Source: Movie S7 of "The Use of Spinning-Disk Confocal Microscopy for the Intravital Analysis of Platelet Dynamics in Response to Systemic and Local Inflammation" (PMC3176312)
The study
The authors label platelets inside living, anaesthetised mice and film them with spinning-disk confocal microscopy in several organs, with and without the bacterial product LPS, which causes inflammation.

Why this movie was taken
It is a closer view (20× objective) of the liver of a C57BL/6 mouse given LPS (1 mg/kg into a vein) 4 h earlier. Red is PE-conjugated anti-CD49b, injected into the blood, which labels platelets (also, more faintly, the rare and larger NK cells). Blue is Alexa Fluor 647-conjugated anti-Gr-1, which labels neutrophils. Vessel walls and Kupffer cells have no label of their own. The colours are captured one after the other, so fast-moving objects can look shifted between colours. Single panel; the white arrow was added by the authors. Scale bar 20 µm. There is no printed clock; related stills in the paper are 2.3 s apart, but the interval of this file is not stated.

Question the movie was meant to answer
How do platelets behave around neutrophils in the liver after LPS, and does the platelet signal there change over time?

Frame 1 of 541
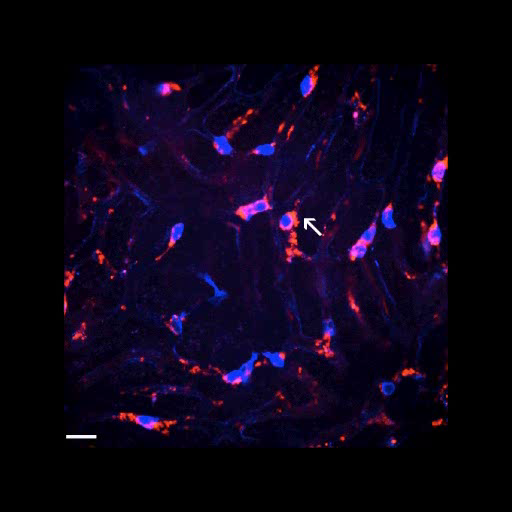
The liver filters portal blood through sinusoids, capillaries so narrow that leukocytes nearly fill them, running between plates of hepatocytes, which are probably the unlabelled dark areas here. Normally most platelets pass through freely. In other work, LPS makes neutrophils lodge in sinusoids, where platelets bind them and can help trigger release of neutrophil extracellular traps. Endothelium and Kupffer cells are also possible platelet anchors, but are unlabelled here. The movie asks whether platelets stay on neutrophils and whether their signal there grows, shrinks or turns over.

Four hours after LPS, the sinusoids already look inflamed: Gr-1-positive neutrophils are scattered across the field, several elongated as if moulded to the vessel or crawling. Many carry CD49b-positive platelets, but unevenly, as some neutrophils are nearly bare. The arrowed neutrophil, about 10 µm across, has a CD49b rim and a clumped platelet trail continuing beyond it, probably along the sinusoid. That rim could be spread platelets, platelet membrane or CD49b on the cell itself. Other platelet clusters have no visible neutrophil, so neutrophils are probably not the only anchor. The faint Gr-1 lines probably trace sinusoid walls, perhaps through Ly6C on endothelium. One frame cannot separate firm adhesion from brief contact.

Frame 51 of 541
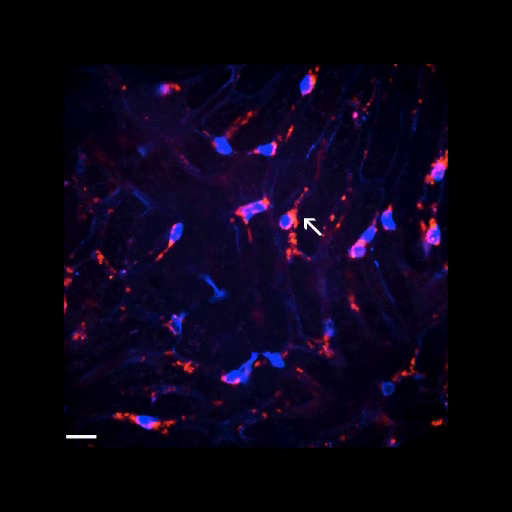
The neutrophils hold firm while the platelets around them turn over, so the two cell types are not behaving as one fixed aggregate. Almost every Gr-1-positive cell keeps its place to within about 1 µm and roughly its shape, which points to arrest rather than the crawling I suggested earlier for the elongated cells. The arrowed neutrophil keeps its main platelet clump and trail throughout, so that contact is sustained. At the very end, a thin beaded CD49b strand extends from its other side, but it is present in only one captured image, so it may be platelets in transit along the vessel rather than newly attached ones. In the neighbouring sinusoid one bead stays fixed while others change place between successive images, as passing platelets would. Platelets also gather between the two neutrophils nearest the edge of the field, most densely around frames 38 to 43, and have mostly scattered by 49.

Brief faint CD49b streaks suggest that some sinusoids still carry flow and can deliver platelets. CD49b over the paired neutrophils looks weaker, perhaps from platelet loss, though bleaching or a focus shift could do the same.

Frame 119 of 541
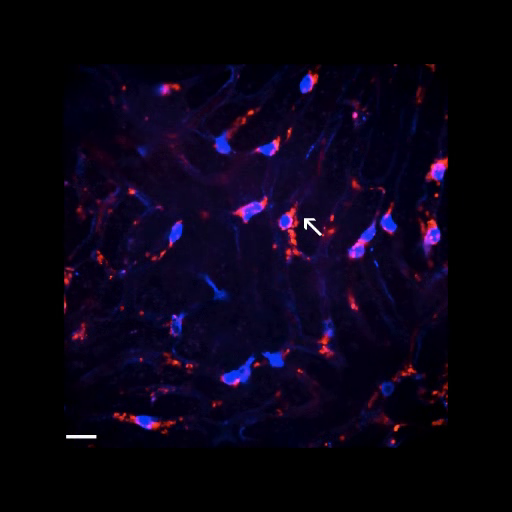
Adhesion in this sinusoidal bed ranges from prolonged arrest to a temporary stop. Most neutrophils stay lodged, but one new Gr-1-positive cell arrives near the centre-left neutrophil, holds for several sampled frames with CD49b over much of its surface, then elongates along the vessel and is gone by frame 119. As it arrived, its CD49b and Gr-1 signals looked separated, probably because it moved between colour captures. It may have carried platelets with it, with flow or crawling then moving it on, though CD49b on the leukocyte itself is possible.

Platelet attachments are also reshaped: the strand trailing from that centre-left neutrophil lengthens, then breaks into clumps and beads, consistent with flow pulling on tethered platelets. The beaded strand beyond the arrowed neutrophil is gone in the next captured image, from frame 56, so those platelets were passing or touched only briefly, while the cell's main clump and trail persist. Passing CD49b streaks show that some sinusoids still carry flow.

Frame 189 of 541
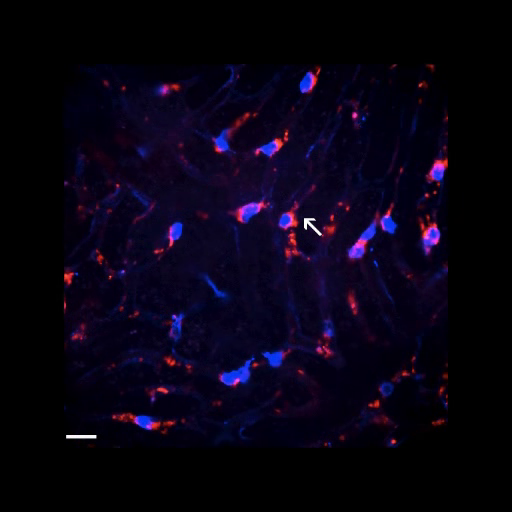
Platelet contacts in these inflamed sinusoids now sort by lifetime, while the resident neutrophils stay arrested. Some last briefly: a thin CD49b strand trails from the lower of the paired neutrophils at frame 131 and is gone by 142, and short clusters beyond the arrowed cell's trail are present at 142 but gone by 154. These are probably platelets passing or briefly tethered in flowing blood.

The arrowed neutrophil keeps its rim and trail, but the clump on the side opposite the trail thins after frame 166, so even a long-lived deposit gives up material, probably by shedding or compaction. The centre-left neutrophil's platelet strand also shortens, whereas the upper-left neutrophil gains CD49b at its edge. Loss at some cells and gain at another argue against bleaching alone and fit local turnover.

An elongated CD49b cluster without a visible neutrophil persists throughout, strengthening the case for another anchor, possibly endothelium or a Kupffer cell.

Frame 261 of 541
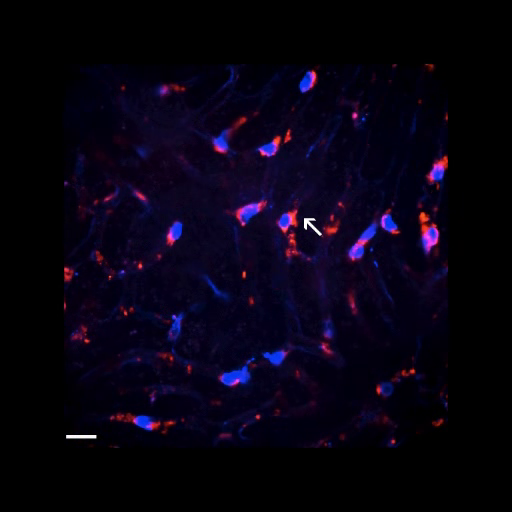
The lodged neutrophils keep exchanging and rearranging their platelets without moving, so turnover happens at the level of each cell. The neutrophil beside the elongated pair gains a CD49b-positive clump on its lower flank by frame 237 and still holds it at 261, consistent with stable capture. Platelets beside the lower right-edge neutrophil gather from separate strands into a denser clump, through new arrivals, contraction or both. The centre-left neutrophil instead loses its strand after frame 225, leaving a compact deposit at its base, probably by shedding, retraction or both.

The arrowed neutrophil keeps its rim and trail, but the thin CD49b extension on its other side fades after 213. Platelets also build up without a visible neutrophil: a cluster in the sinusoid between the arrowed cell and the pair grows and brightens, clearest at 223 to 261, although CD49b signal overall is fading. Near the ring-like Gr-1-positive cell, a bright platelet cluster appears at 201 and has dispersed by 237, whereas the elongated neutrophil-free cluster below the pair endures. A platelet-sized spot beside the arrowed trail stops from about 212 to 247 and then leaves, so a single platelet-sized object can arrest briefly away from a neutrophil.

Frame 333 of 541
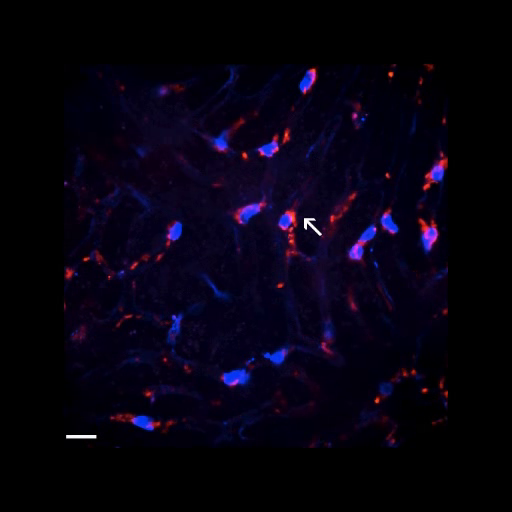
Flow and adhesion keep remodelling the platelet deposits, while the resident neutrophils stay put. The neutrophil beside the elongated pair gains platelets on its upper side around frames 285 to 321, then loses them by 333, along with most of its lower-flank clump, so what I called stable capture was only temporary. The lower right-edge neutrophil sheds the dense clump above it soon after 261. Conversely, the centre-left neutrophil regains a beaded strand, clearest at 309 and broken into segments by 333, suggesting that this sinusoid can be re-seeded.

Between the arrowed cell and the pair, a compact platelet cluster with no visible neutrophil opens and stretches into a thin strand. Shear probably draws it out along the vessel while some platelets stay attached, perhaps to endothelium or a Kupffer cell, though platelet exchange could give the same shape.

The arrowed neutrophil keeps its rim and trail, but the trail's far end thins. Its deposit outlasts its neighbours' without being static.

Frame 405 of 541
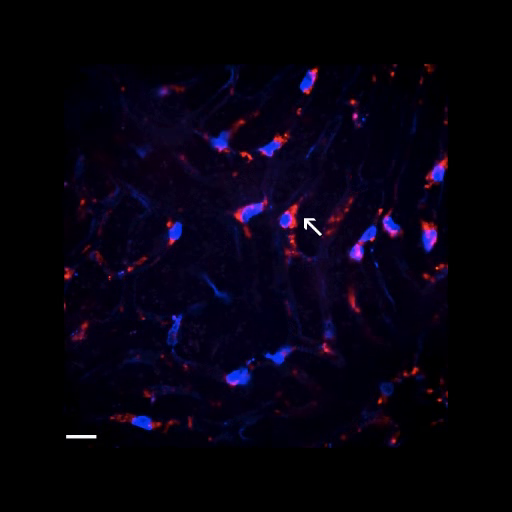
The platelet population is being replenished as well as shed, while the resident neutrophils still hold their places. Platelets build up around the two upper neighbours: the right-hand neutrophil's separate CD49b clusters become a denser cap, and the single bead between the two cells grows into a clump. The neutrophil beside the elongated pair regains CD49b on its lower flank, and beads appear along the upper paired cell from 381, some leaving by 405. Sites that lost platelets can evidently bind them again, and these gains argue against bleaching as the main cause of the earlier losses.

The neutrophil-free strand between the arrowed cell and the pair is met at its upper end by bright beads at 393, but these move away along the sinusoid by 403, so they were probably passing. The strand itself turns granular and lengthens, from roughly 25 to over 30 µm, as though its platelets were separating along the vessel. Below the lower right-edge neutrophil, another deposit without a visible neutrophil persists from 369, probably on endothelium or a Kupffer cell.

The centre-left neutrophil's segments first join into a nearly continuous strand, around 343 to 379, then break up again, and a bead settles on its opposite side from about 385. The arrowed neutrophil keeps its trail, while CD49b extends farther from its opposite side, through new capture or platelet spreading.

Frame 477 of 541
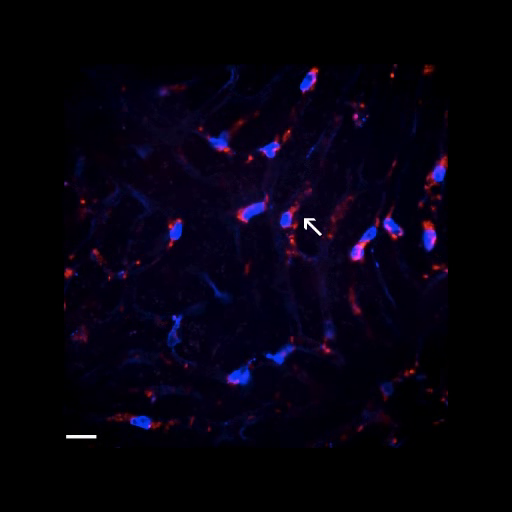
Even the longest-lived platelet deposit is now coming apart, although its neutrophil stays lodged. The arrowed cell's CD49b rim is still dense at frame 429 and turns granular by 441; thick beads remain until 475, then much of the deposit goes between one captured image and the next, leaving thinner beads at 477. Weakening contacts between platelets, with flow pulling them away, would probably do this. The trail on its other side persists, so attachment differs even around one neutrophil.

Other sites lose platelets too: the upper right-hand neighbour's cap and the clump between the two cells shrink, and the centre-left strand largely disappears by 427. Capture has not stopped, however. The centre-left neutrophil builds the bead on its opposite side into a CD49b cap. The neighbour of the elongated pair collects beads on its lower flank, clearest at 445 to 457, and keeps a compact deposit there at 477. CD49b over the lower paired neutrophil brightens. Platelets collect between the two right-edge neutrophils from 417 to 465, then thin by 477.

The neutrophil-free strand becomes fainter and more diffuse, as do other deposits nearby, which fits gradual focus loss and bleaching better than shedding. Neither explains the new beads or the rim's abrupt loss.

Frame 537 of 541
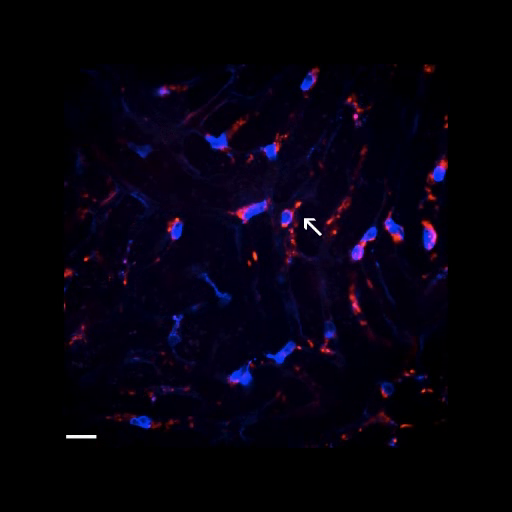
Some sinusoidal sites are again collecting platelets, both with and without neutrophils, while most resident neutrophils stay arrested to the end. Many deposits and sinusoid outlines sharpen and brighten together from about frame 494, including the strand between the arrowed cell and the pair, so focus recovery accounts for part of this apparent gain. Some changes go beyond it. The neighbour of the elongated pair enlarges its lower-flank deposit into a thick CD49b cap from about 507. The neutrophil-free deposit below the pair ends about as bright as at the start although the tissue's background CD49b signal has faded to roughly a third, and separate beads appear beyond it, so passing platelets have probably joined it. CD49b also strengthens on the flank of the ring-like Gr-1-positive cell, and brief bright spots elsewhere show that supply continues.

At the arrowed neutrophil, the extension opposite the trail is sparse by 507. Flank beads return from about 519 to 529, after the focus change, and the trail persists as beads. A compact clump beside the sparse extension at 537 is in the last captured image only, so it may be passing.

A few neutrophils have crept: the neighbour of the pair now lies about 7 µm, and the right-hand of the two lower neutrophils about 6 µm, from where they began, the latter elongated along its sinusoid. Overall, platelet signal turns over locally around mostly stationary neutrophils rather than simply growing or fading. Which molecules hold the platelets, and whether extracellular traps form, cannot be told from these labels.

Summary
Four hours after LPS, neutrophils have lodged in the narrow liver sinusoids and platelets adhere around them, while flow elsewhere still delivers more platelets. Gr-1-positive neutrophils mostly hold their places from frame 1 to 537, although one temporary arrival leaves by 119. Platelet contacts change much faster. The centre-left neutrophil loses its CD49b-positive strand after 225, regains a beaded one by 309 that is nearly continuous around 343 to 379, and largely loses it by 427, when a cap is forming on its other side. The neighbour of the elongated pair gains, loses and regains flank platelets. The arrowed neutrophil keeps its platelet trail, but its rim turns granular around 441, loses much of its platelet signal abruptly at 476 and is sparse by 507; some flank platelets return by 519 to 529. Other deposits grow or persist without a visible neutrophil. Capture, rearrangement and shedding under flow probably maintain this changing coat. Times are frame numbers, since the frame interval is not stated; each captured image is held for about six file frames, so there are about 90 separate images.

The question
After LPS, platelets gather on and beside stationary neutrophils as rims, caps and trails, and their signal does change, though not in one direction. Frames 261, 333, 405, 477 and 537 show gains and losses at neighbouring cells; the arrowed rim's loss between 429 and 507 is the clearest. Both labels fade strongly: diffuse CD49b background falls to roughly a third, so the overall decline cannot be read as platelet loss. Focus also worsens late and recovers from about 494. Local gains against that fading, and losses at one site while its neighbours hold, are the evidence for real turnover. In the same paper's untreated liver (Movie S2), neutrophils are few and almost no CD49b stays in place, so the lasting deposits fit the LPS response; other intravital work also reports platelets binding mainly to neutrophils already adherent in sinusoids after LPS (PMC7918512). The answer is clear for local turnover, but only partial overall: single fast platelets cross between captured images, and CD49b cannot separate whole platelets from fragments or from CD49b on the leukocyte.

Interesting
1. Platelet deposits persist without visible neutrophils, notably below the elongated pair (frames 1–537), and one between the arrowed cell and the pair grows by 223, then draws out along the vessel. Endothelium or Kupffer cells may anchor them; in the paper's LPS movie with labelled Kupffer cells (S11), platelets do sit on Kupffer cells. The persistence is clear, the anchor here is a guess. Label CD31 and F4/80, then deplete neutrophils or Kupffer cells separately.

2. The arrowed neutrophil's rim and trail behave differently. The rim loses platelets in a step and then partly refills, while the trail only thins gradually, by no more than bleaching could explain. One cell may have platelet contacts of different strength, set by adhesion molecules, local flow or extracellular DNA. I am fairly sure of the difference, unsure of the cause. Block P-selectin or Mac-1, stain extracellular DNA and von Willebrand factor, and measure flow.

3. "Arrested" neutrophils are not inert. The neighbour of the elongated pair shifts by about 7 µm between frames 1 and 537 and the right-hand of the two lower neutrophils by about 6 µm, elongating along its sinusoid, while the arrowed and right-edge cells move 2–3 µm. The left-hand lower neutrophil loses its long extension, leaving small Gr-1-positive fragments near its former tip. Slow crawling is likely, though tissue deformation and shape change could contribute. In endotoxemia, blocking CD44–hyaluronan binding cuts the number of adherent sinusoidal neutrophils by 50–70% (PMC4330908). Track cells in three dimensions against labelled vessels, with integrin or CD44 blockade.

